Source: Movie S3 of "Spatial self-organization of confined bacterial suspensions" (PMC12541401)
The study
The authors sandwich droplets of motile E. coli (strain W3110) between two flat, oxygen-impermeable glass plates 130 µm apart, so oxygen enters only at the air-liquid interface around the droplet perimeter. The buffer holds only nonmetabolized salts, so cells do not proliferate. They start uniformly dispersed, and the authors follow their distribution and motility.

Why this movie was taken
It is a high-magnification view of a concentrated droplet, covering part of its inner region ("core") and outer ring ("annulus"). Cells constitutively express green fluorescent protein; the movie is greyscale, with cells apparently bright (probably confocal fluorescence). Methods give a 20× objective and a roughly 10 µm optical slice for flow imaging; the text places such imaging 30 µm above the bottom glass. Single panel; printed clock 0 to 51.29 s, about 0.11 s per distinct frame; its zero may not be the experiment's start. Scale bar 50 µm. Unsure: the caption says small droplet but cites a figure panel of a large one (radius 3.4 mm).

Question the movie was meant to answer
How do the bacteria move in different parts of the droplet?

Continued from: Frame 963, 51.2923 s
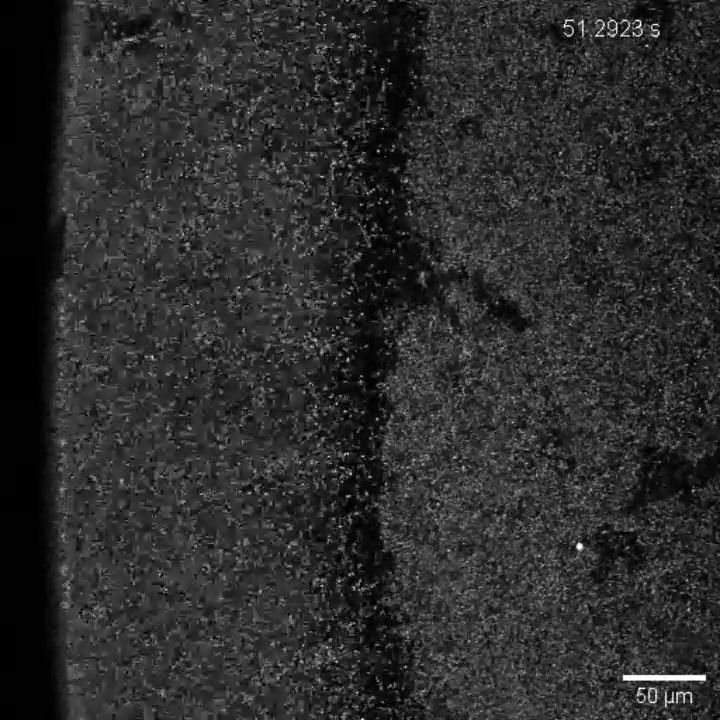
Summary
Respiration and oxygen-guided swimming probably keep this droplet divided. Cells near the rim receive oxygen, power their flagella and probably consume most of it before it reaches the core. At 0 s the GFP-labelled cells already form a dense annulus about 160 µm wide, a cell-poor strip about 30–50 µm wide and a dense core, so the movie shows this pattern being maintained but not formed.

Annulus cells lose over three-quarters of their fine pattern in about 0.1 s. Core cells need 1–2 s to lose half, as Brownian motion would produce, while the core's edge, gaps and bright clump stay put. Swimmers repeatedly enter and leave the strip: they reach far in below the core's notch at 4–11 s, bays open near the notch at 19.2, 25.5, 31.8 and 46–47 s, and the widest opening, toward the top at 38 s, takes several seconds to refill. An oblique dark streak in the annulus persists throughout, bending by about 20 µm and swinging back.

At 51.3 s the strip remains cell-poor, the core edge has stayed within about 2 µm and the core shows no visible recruitment. Oxygen supply and consumption are therefore probably near balance.

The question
The movie answers clearly at the population level: annulus cells swim vigorously, whereas core cells are nearly immotile but jiggle. Comparing 0 with 1.6 s shows this first. The frames at 6.7, 24.0, 31.8 and 51.3 s confirm it, with the annulus pattern and inner edge changing while the core's notch, main gaps and clump stay put. Motion slows continuously across the strip, where sparse cells come and go, and reaches the core's level at the core edge.

The answer is only partial for how individuals move. Single tracks, swimming speeds and collective flow are not resolved, and compression limits what fast motion can show. Oxygen is not measured here, so its role as the cause is inferred. It is supported by another movie of the study, in which the oxygen signal is lowest at the cell-poor ring, and by work showing that E. coli in nutrient-free buffer stops swimming when oxygen runs out [PMC5823856].

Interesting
1. The strip's density falls gradually on the annulus side but abruptly at the core. Swimmers may have left toward oxygen while core cells stalled. The asymmetry is clear; its cause is moderately likely. Film its formation at this magnification with an oxygen sensor, comparing wild type with Δaer Δtsr cells.

2. Swimmers repeatedly enter the strip, yet stranded cells do not visibly accumulate in it. They may turn back or be swept back before losing proton motive force. I am moderately confident, although cells could leave the optical slice. Track sparsely labelled cells in three dimensions and time motility loss after oxygen removal.

3. Ragged dark gaps persist in the slowly jiggling core, but a similar patch and a bending streak also persist among vigorous swimmers. The gaps may therefore be bodies that exclude cells, such as debris or aggregates, and not only unmixed fluid. Their persistence is clear; their nature is uncertain. Image them in depth with transmitted light and a stain for dead cells or matrix, then restore oxygen and see whether core cells swim again and whether the gaps remain.

